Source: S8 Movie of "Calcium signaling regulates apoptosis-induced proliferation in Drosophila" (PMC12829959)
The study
The authors make "undead" cells in the larval eye-antennal disc. ey-Gal4 drives the pro-apoptotic gene hid together with p35, which blocks effector caspases but not the initiator caspase Dronc. Such cells survive and signal neighbours to proliferate. The authors ask whether calcium plays a part and which channels might carry it.

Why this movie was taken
It is one of a set comparing undead discs with different genes knocked down. Here the undead disc (ey>hid,p35) also expresses RNAi against Pkd2, a TRP-family channel (caption typo: "Pkd22"). The cytosolic calcium sensor GCaMP6s (brighter when calcium rises) is UAS-driven, so it reports from the ey-Gal4 domain. A third-instar disc was dissected into saline with 1.5 mM calcium and filmed ex vivo by confocal, one optical layer, 600 frames at 1 s (10 min). Single panel in false colour, presumably blue low to red high; no colour key, clock or scale bar.

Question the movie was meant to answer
How does the calcium signal behave over time, and where, in an undead disc with Pkd2 knocked down?

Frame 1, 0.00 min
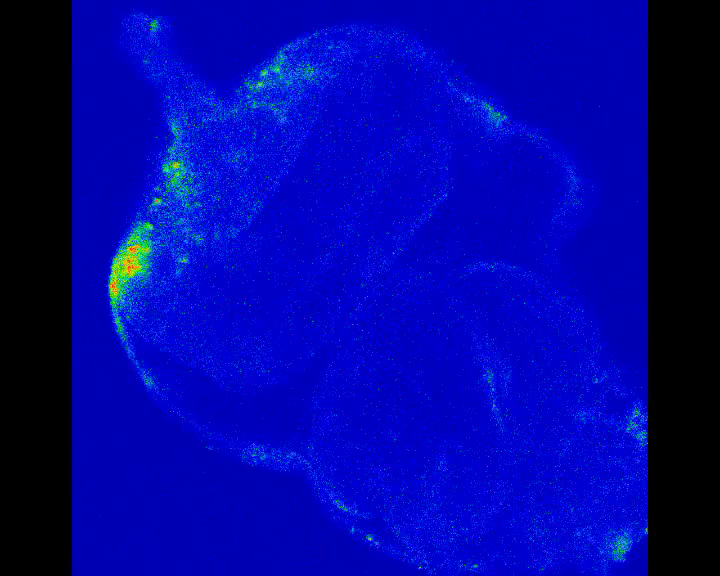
The eye-antennal disc is a folded sac of larval epithelium: a columnar disc proper, faced by a thin peripodial layer, that will build the eye, antenna and head capsule. Here two lobes are joined at a constriction. The upper one, carrying a slender stalk that is probably the optic stalk, is likely the eye part and the lower one the antennal part, though undead overgrowth can distort this anatomy.

In these cells hid activates Dronc while p35 blocks the effector caspases, so they persist and send growth signals to neighbours. Cytosolic calcium is normally kept low by pumps and rises when channels in the plasma membrane or ER open; gap junctions can pass the signal between cells. Knocking down Pkd2 tests whether this channel contributes to calcium activity in undead tissue.

At the start, most of the disc reports low calcium. GCaMP6s is strongest in a multicellular patch at the eye lobe margin below the stalk, with scattered cell-sized spots along the margin on both sides of the stalk base and weaker foci at the antennal edge. Calcium is therefore probably raised locally, but uneven ey-Gal4 expression or tissue thickness in the optical plane could also brighten these places. Only change over time will separate active signalling from steady sensor level.

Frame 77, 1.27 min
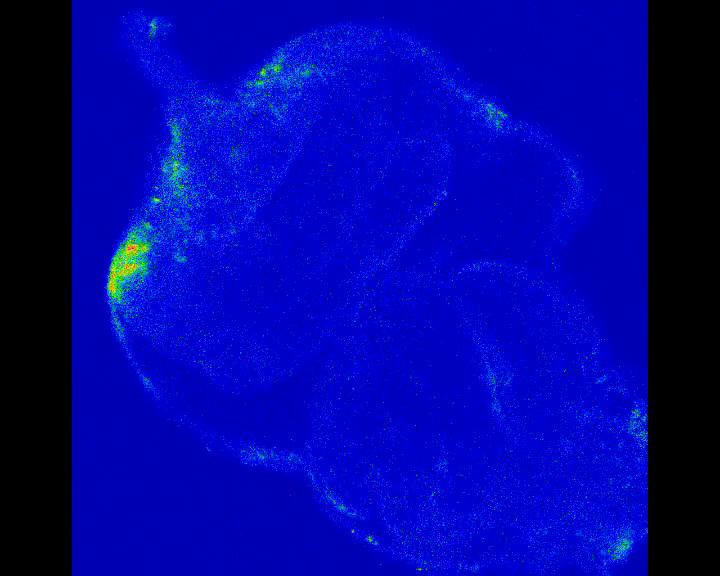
A few cells of the undead disc already fire brief, local calcium signals, but no wave crosses the tissue. At about 0.3 min one cell on the far side of the stalk base, lying among steady spots, rises to roughly twice its resting GCaMP6s signal and is back within about 15 s. At 0.6 min a small group of cells across the stalk end of the eye-margin patch rises about 1.7-fold for some 6 s, and neither event recruits cells beyond it. A rise and recovery this fast, in place and while nearby cells stay level, fits channel opening or ER release followed by pumping, and tissue drift explains it poorly. In wing discs of older larvae, single-cell spikes and short multicellular transients are likewise the common forms (PMC8601605).

The rest of the patch holds a high, steady level. It loses about a tenth of its signal in the first minute, mainly at its lower focus, while the focus nearer the stalk does not fade. Bleaching would dim both, so a local calcium fall or slight movement through the optical layer is more likely. Cells with balanced calcium entry and pumping, or cells simply rich in sensor, would both look this steady.

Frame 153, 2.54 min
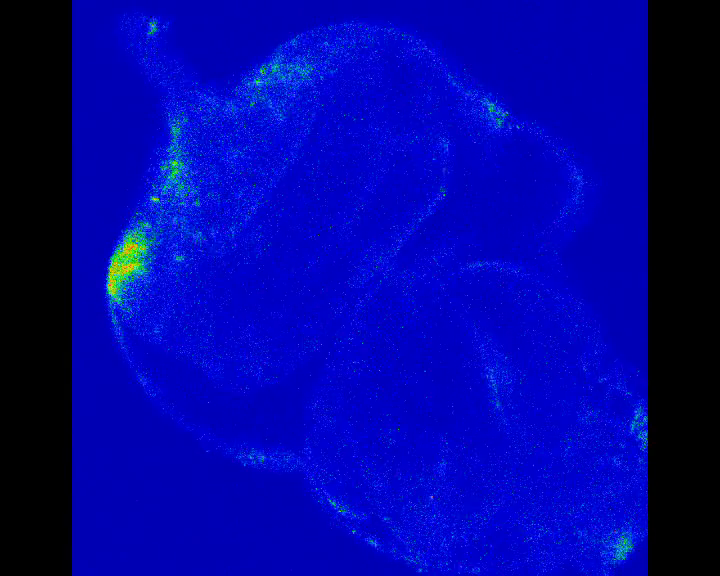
The undead disc remains free of waves, but one small site on the eye margin, beyond the far side of the stalk base, fires twice. It flashes near 1.7 min and again, more strongly, about 12 s later, reaching roughly twice its resting signal for only 4 to 6 s each time while its neighbours stay level. Two stationary spikes in the same place suggest a cell whose calcium source reloads and opens again, through the ER or the plasma membrane, without passing the signal on. In wing discs, release through ER IP3 receptors drives such spikes (PMC8601605); nothing here identifies the source.

Inside the eye-margin patch, the two strongest foci change slowly in opposite directions. The focus nearer the stalk is at its brightest from about 1.3 to 2.3 min and then slips back, while the lower focus regains part of what it lost in the first minute. The changes are only about a tenth, too slow for spikes, and could reflect slow calcium shifts between cells or slight movement of the tissue. The patch as a whole keeps its level, as expected of sustained calcium or abundant sensor.

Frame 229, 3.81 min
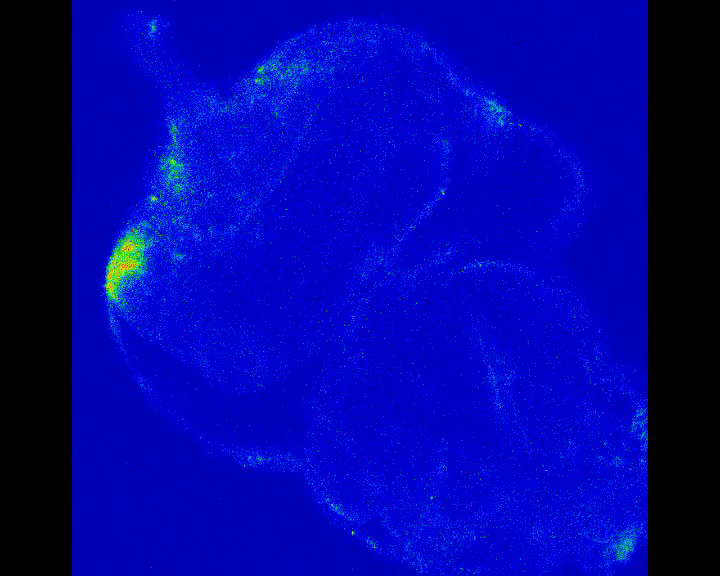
The stalk end of the eye-margin patch now signals repeatedly. The same small group of cells that pulsed in the first minute rises at about 2.6 min and again at 3.1 min, about 1.5- and 1.8-fold, for 5 to 7 s each. The 3.1 min pulse spans the width of the patch end, several cells across, then collapses in place, so calcium or IP3 may be shared among close neighbours but goes no farther. At about 3.6 min a separate site within the patch, near its lower focus, brightens by about a quarter for some 15 s. With Pkd2 RNAi these cells can therefore still raise calcium in brief bursts, using other channels, ER release or Pkd2 left by incomplete knockdown.

The bulk of the patch holds its level between bursts, so its steady signal and its spikes need not share a cause. Spots beside the stalk base keep fading slowly, and an epithelial outline between the lobes becomes clearer. Bleaching cannot strengthen an outline, so the tissue is probably also settling slowly through the optical layer.

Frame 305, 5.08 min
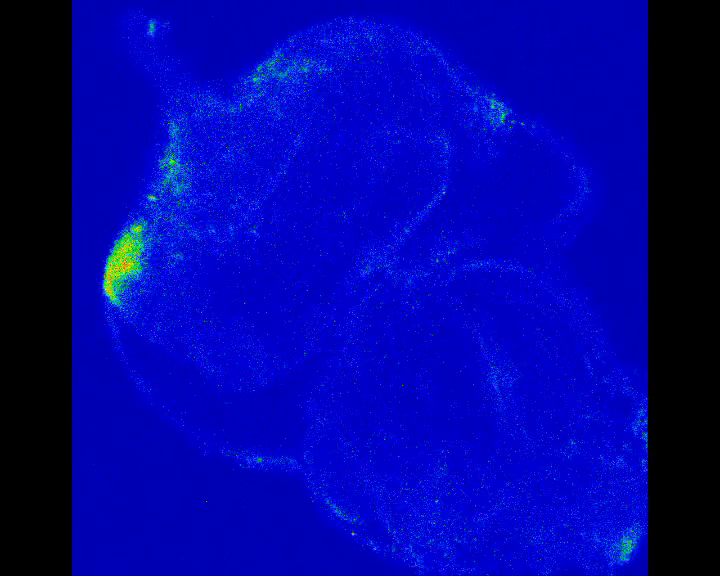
One cell-sized site in the undead disc switches to a lasting high signal. At the stalk end of the eye-margin patch, the end group first pulses for about 5 s at 4.0 min, with a weak brightening along the patch's outer rim. Then, from about 4.2 min, a spot just beside it rises almost threefold in some 20 s and stays high to 5.08 min. Over the same time the focus below it loses its peak, while the lower focus remains strong.

A sustained calcium rise, with channels staying open or pumping overwhelmed, fits a step this sharp better than drift, because the disc moves outward only slowly and steadily and the tissue beyond the patch shows no jump at this moment. Local movement remains possible, since the patch's opposite tip brightens a little at about the same time. The sequence of the site within the patch at 3.6 min, the end group at 4.0 min and the end spot at 4.2 min steps toward the stalk, as if passed from cell to cell. This is one sequence only, the earlier pulses had no such follower, and nothing travels on past the patch.

No wave crosses either lobe. Small, evenly spaced dots begin to appear at the constriction.

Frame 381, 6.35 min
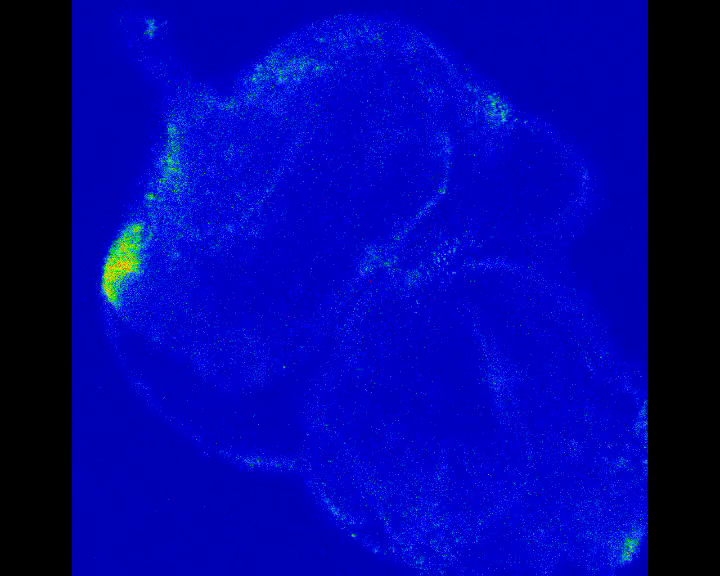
The end cell of the eye-margin patch keeps its high signal, losing only about a tenth between 5.1 and 6.4 min. Spikes in its immediate neighbours recover within about 10 s, so this is a different state: calcium held up for minutes, or a sensor-rich cell brought into the optical layer. The small group beside it pulses again at about 6.2 min, weakly, by about a third for some 8 s, so these cells can still release or admit calcium and clear it quickly. On the outer eye margin beyond the stalk, another small site rises nearly twofold at about 5.2 min and recovers within some 15 s. Neither event spreads.

At the constriction between the lobes, the fine, regularly spaced dots multiply, and the cluster on the far eye margin also becomes dotted. They do this gradually, over minutes, while the whole disc outline creeps outward. They are therefore probably cell profiles or bright bodies in a fold coming into view, rather than cells switching on calcium signalling.

No wave appears in either lobe, and the patch holds its total signal.

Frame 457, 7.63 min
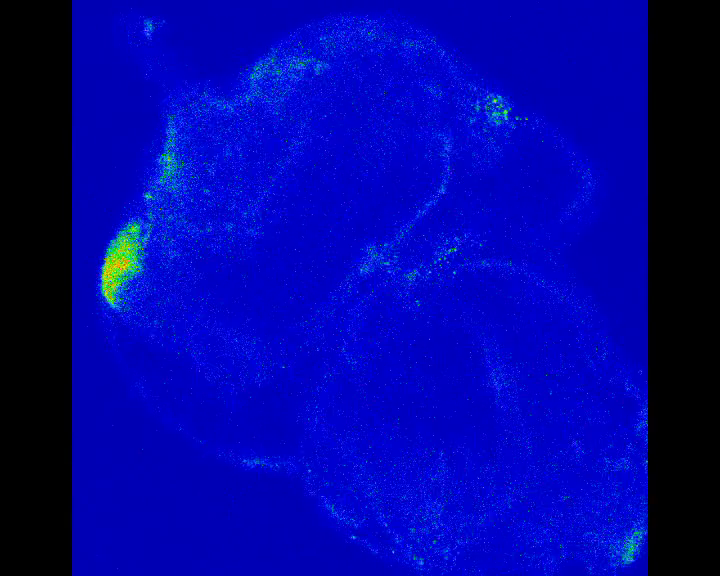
The undead disc shows no calcium wave, and its main change is slow: discrete points of GCaMP6s signal become more distinct in three separate places. The dots at the constriction, already forming before this interval, reach their greatest number, the cluster on the far eye margin gains more of them, and a looser group appears near the edge of the antennal lobe. Most simply persist. A few at the outer edge of the far cluster brighten for some 10 to 15 s, but the signals are small enough that slight movement could produce them. The dots are about the width of a columnar disc cell, so they could be cells cut end-on or bright bodies within cells.

Scattered single-cell calcium rises are possible, but three distant groups sharpening together over minutes, while the eye lobe spreads outward on all sides and the margin below the patch fades, fits a disc flattening or swelling through the optical layer better. The patch keeps its total signal and fires no strong pulse, so the cells that spiked earlier are quieter now.

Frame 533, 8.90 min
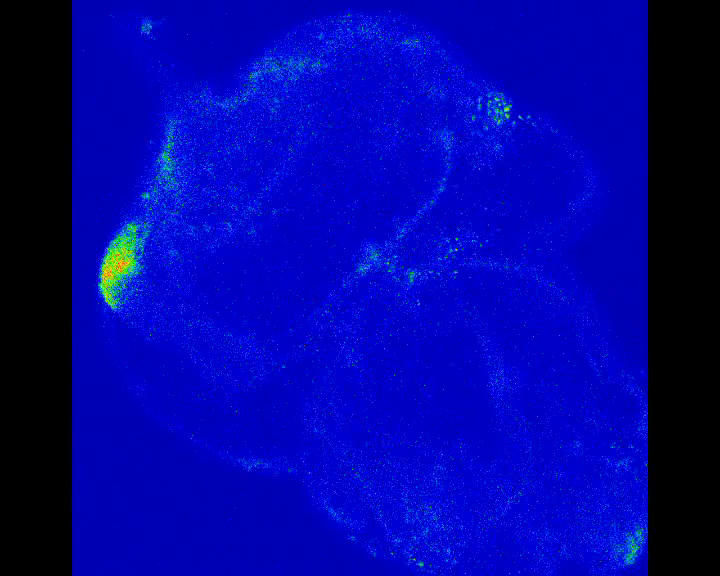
One cell-sized site in the undead disc fires a single brief calcium signal. At about 7.97 min a faint spot inside the eye lobe, inward from the stalk end of the patch, doubles its GCaMP6s signal for some 6 s and returns to rest without moving or recruiting its neighbours. Brief channel opening or ER release followed by pumping fits this better than slow tissue movement. No wave follows, and the eye-margin patch keeps its strongest cells and its total signal. Whatever sustains it, abundant sensor or balanced calcium entry and pumping, has not run down with Pkd2 RNAi.

The dotted groups continue to change slowly. On the far eye margin more points resolve into a compact cluster. At the constriction the row thins to fewer but brighter dots, and two compact clusters nearer the eye lobe strengthen. A signal handed from cell to cell could look like this, but no advancing front links the dots. The eye lobe's outline meanwhile keeps moving outward on opposite sides, so the disc is probably flattening or swelling, carrying different cells or bright bodies through the optical layer.

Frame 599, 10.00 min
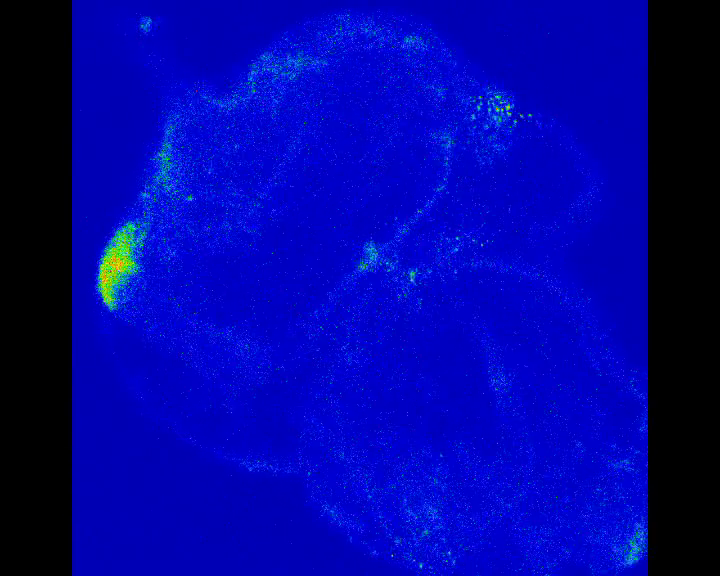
The undead disc ends with its clearest single-cell calcium signal. Just inside the eye margin, between the patch and the stalk base, a spot no larger than a cell brightens weakly near 9.6 min, then peaks near 9.8 min at about 3.5 times its resting signal. By 10.00 min it has lost roughly two thirds of that rise, without moving. A brief calcium rise through channel opening or ER release, then pumping, fits this best, though recovery is not complete when the recording ends. At nearly the same moment the stalk end of the patch pulses by about a third for some 6 s, and a weaker brightening runs along its outer rim. The two sites are well apart with no visible signal between them, so a shared trigger is only a guess.

The patch stays bright. Of the two antennal-edge groups, one persists while the other fades as it moves to the edge of view, and the dots at the constriction dim after about 9.1 min, as drift would produce. Over ten minutes this Pkd2 RNAi disc therefore combines a stable regional signal with occasional local spikes and no intercellular wave. Whether Pkd2 loss lowered calcium activity requires comparison with undead discs retaining Pkd2.

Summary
In undead disc cells, hid activates Dronc while p35 blocks the effector caspases, so the cells survive and signal neighbours to divide. Their cytosolic calcium reflects entry and ER release balanced against pumping; Pkd2 RNAi tests one channel, which may act at the ER (proposed from macrophage work, PMC3275576). This disc showed no intercellular wave in ten minutes. A multicellular eye-margin patch kept the strongest GCaMP6s signal throughout, with its total falling about a tenth in the first minute and then recovering. Against this steady level, small sites flashed for about 5 to 15 s: beside the stalk base at 0.3 min, on the far margin at 1.7 and 1.9 min, at the patch's stalk end at 0.6, 2.6, 3.1, 4.0, 6.2 and 9.8 min, inside the eye lobe at 8.0 min and near the stalk base at 9.8 min. One spot at the patch end rose almost threefold from 4.2 to 4.6 min and then declined only slowly. Dots emerged gradually at the constriction and far eye margin, clearly from about 5 min, while cells beside the stalk base faded. The eye lobe's outline spread outward on all sides, by roughly 5% in diameter, so flattening or swelling through the optical layer probably explains these slow changes.

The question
The movie answers this for one disc. Calcium signal is steady and regional, strongest in the eye-margin patch, with sparse, brief, local flashes, some repeating at one site, and no wave. The paper's companion movies give a first comparison. By one fixed brightness criterion, this disc has 8 flashes, against 131 in an undead disc and 118 in an undead disc with control RNAi, and 14 each in ey-Gal4 and ey>p35 discs. Its lastingly bright area is also about six to nine times smaller than in the two undead discs. Pkd2 RNAi thus goes with calcium activity close to the non-undead level. This is suggestive only: it is one disc per genotype, the optical layer differs, equal imaging settings are assumed, and a brighter disc passes a fixed criterion more easily. A noise-scaled criterion gives a smaller gap, 63 against 235 and 194, with 59 in ey-Gal4. Several discs and proof of knockdown are needed.

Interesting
First, the eye-margin patch stays bright and confined. The ey-Gal4 disc has a similar, dimmer patch near its stalk, so the patch need not be a product of undead signalling. Strong driver expression or tissue thickness there may explain its steady level. A co-expressed calcium-insensitive fluorophore and a final ionomycin calibration would separate sensor from calcium.

Second, the patch's stalk end fires repeatedly, in pulses of 5 to 8 s that stay within a few cells, and a spot beside it then stays high for minutes. I am confident of the pulses and less so that the lasting step is calcium rather than movement. Single-cell spikes and local transients predominate in wing discs of older larvae (PMC8601605). Blocking ER release or gap junctions would test the source and why the pulses stay local.

Third, the closely spaced dots could be cells cut end-on, bright bodies within cells, or scattered calcium rises. Drift very probably contributes, because the outline moves at the same time. Fast z-stacks with membrane and nuclear markers would identify them.

